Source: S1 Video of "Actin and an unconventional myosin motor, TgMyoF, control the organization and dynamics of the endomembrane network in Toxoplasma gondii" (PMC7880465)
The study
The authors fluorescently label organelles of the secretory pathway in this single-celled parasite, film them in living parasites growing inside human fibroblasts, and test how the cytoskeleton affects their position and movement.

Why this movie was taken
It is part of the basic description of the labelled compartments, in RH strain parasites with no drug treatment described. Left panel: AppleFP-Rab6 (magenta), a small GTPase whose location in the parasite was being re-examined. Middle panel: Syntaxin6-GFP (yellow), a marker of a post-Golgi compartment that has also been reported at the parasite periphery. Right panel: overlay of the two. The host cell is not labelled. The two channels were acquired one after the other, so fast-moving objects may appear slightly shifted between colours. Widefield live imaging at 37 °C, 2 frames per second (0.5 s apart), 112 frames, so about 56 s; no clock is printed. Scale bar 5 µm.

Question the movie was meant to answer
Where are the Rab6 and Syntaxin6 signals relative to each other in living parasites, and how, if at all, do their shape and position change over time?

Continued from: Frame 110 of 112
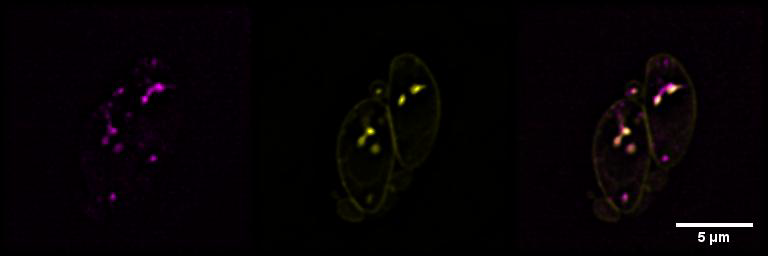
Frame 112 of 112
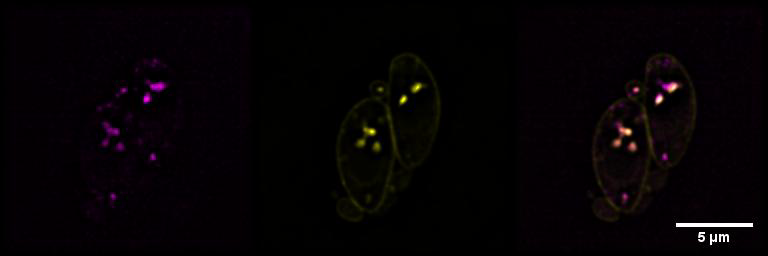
The right-hand parasite's post-Golgi compartment loses its Rab6-rich link between lobes after about 6 to 7 s. The link is still continuous at 0.5 s, but within the next 0.5 s the gap clears. Most of the Rab6 membrane stays with the outer lobe and now points apically, while the inner lobe is compact. The Syntaxin6 lobes remain about 1.2 µm apart and do not spring away from each other, so the link was not holding them together under strong tension. Recoil after the link broke or let go would fit, as would touching tubules that slipped apart, so the case for a real connection remains open. Earlier gaps refilled, so this may not last.

In the left-hand parasite, the apical stalk shortens to a stub of about 0.5 µm without visible release, and the bridge thins but holds, leaving three arms from one junction. The separated body is now sharp and comes close to the lobes, still with no neck, which supports its being separate.

Over the 56 s, the markers shared a compartment, with Rab6 enriched on its mobile extensions; most cycles ended in withdrawal or contact, and no carrier release was proven.

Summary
In *Toxoplasma*, cargo leaves the Golgi through post-Golgi membranes that sort it onward. Here each tachyzoite keeps one main two-lobed compartment carrying Rab6 and Syntaxin6, whose overall position stays roughly constant while its membrane remodels within seconds. In the left-hand parasite, a shared-membrane tubule extends by 4 s and a body carrying both markers separates by about 4.5 s, then stays nearby to the end. The bridge between its lobes narrows and refills repeatedly: it is unresolvable at about 26 s, restored by 30 s, and beaded then refilled at 42–45 s. In the right-hand parasite, Rab6-rich projections repeatedly extend and withdraw, mostly over steadier Syntaxin6 lobes, and Syntaxin6 enters some as a thin spike. A Rab6 link with no resolvable Syntaxin6 spans the lobes at the start, recurs briefly, and returns from about 49 s as the lobes move from about 1.1 to 1.5 µm apart; they close to about 1.2 µm before it is lost at the end. One Rab6 punctum runs forward at about 0.6 µm/s within the first 4 s. Intermittent motor pulling and membrane recoil probably drive the projections, but neither tracks nor motors are labelled.

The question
The movie answers this partly. Rab6 and Syntaxin6 overlap extensively at one post-Golgi compartment in both parasites (frames 1, 30, 61, 91, 112). Rab6 is enriched on projections and on the link between lobes (frames 1–3, 77–80, 98–111) and marks separate puncta; Syntaxin6 concentrates in the lobes and faintly outlines the parasites. Shape changes within seconds, through tubule extension and withdrawal (frames 9–42), meeting of projections from the two lobes (frames 73–76) and reversible necking (frames 47–61, 86–91). The two signals are offset by about 0.1 µm overall, so small offsets mean little, but whole projections rich in Rab6 exceed that. Carrier release is not proven; frames 42–45 give the best candidate. Two parasites without a Golgi marker cannot place Rab6 relative to the Golgi.

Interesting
1. The left-hand parasite's separated body stays about 1 µm from its source for roughly 50 s. It is blurred at first and sharpens at the end without showing a neck, so separation is fairly likely. It could be a tethered or independent sorting compartment. Photobleaching the body and watching for recovery, with super-resolution imaging, would test continuity.

2. Rab6 projections regrow from similar sites and mostly withdraw or touch the other lobe; at frames 37–41 one Rab6 strand seems to pass from the outer to the inner lobe. In HeLa cells Rab6 carriers leave at a few lasting sites near the ends of the Golgi (PMC5665954), and this may be similar. I am confident of the recurrence, not of the mechanism. In the study's companion Rab6 movies the signal changes much less over 2 s after cytochalasin D or myosin F depletion than in untreated or vehicle-treated parasites, which fits an actin and myosin F system; filming single tubules in three dimensions would test whether it pulls them.

3. Two lobes per parasite could be the ordinary shape of the compartment or the start of division, since the Syntaxin6 compartment elongates and divides before the nucleus (PMC3963449). The Rab6 link would then join two halves not yet fully parted. I cannot choose between these. Following the lobes for an hour with Golgi and daughter-bud markers would decide.

4. The left-hand parasite's basal Rab6 structure bends, stretches and compacts without leaving the pole, often with faint Syntaxin6. It could be an anchored flexible tubule or clustered carriers; I slightly favour a tubule. Faster super-resolution imaging with dense granule and endosome-like markers, plus correlative electron microscopy, would distinguish them.

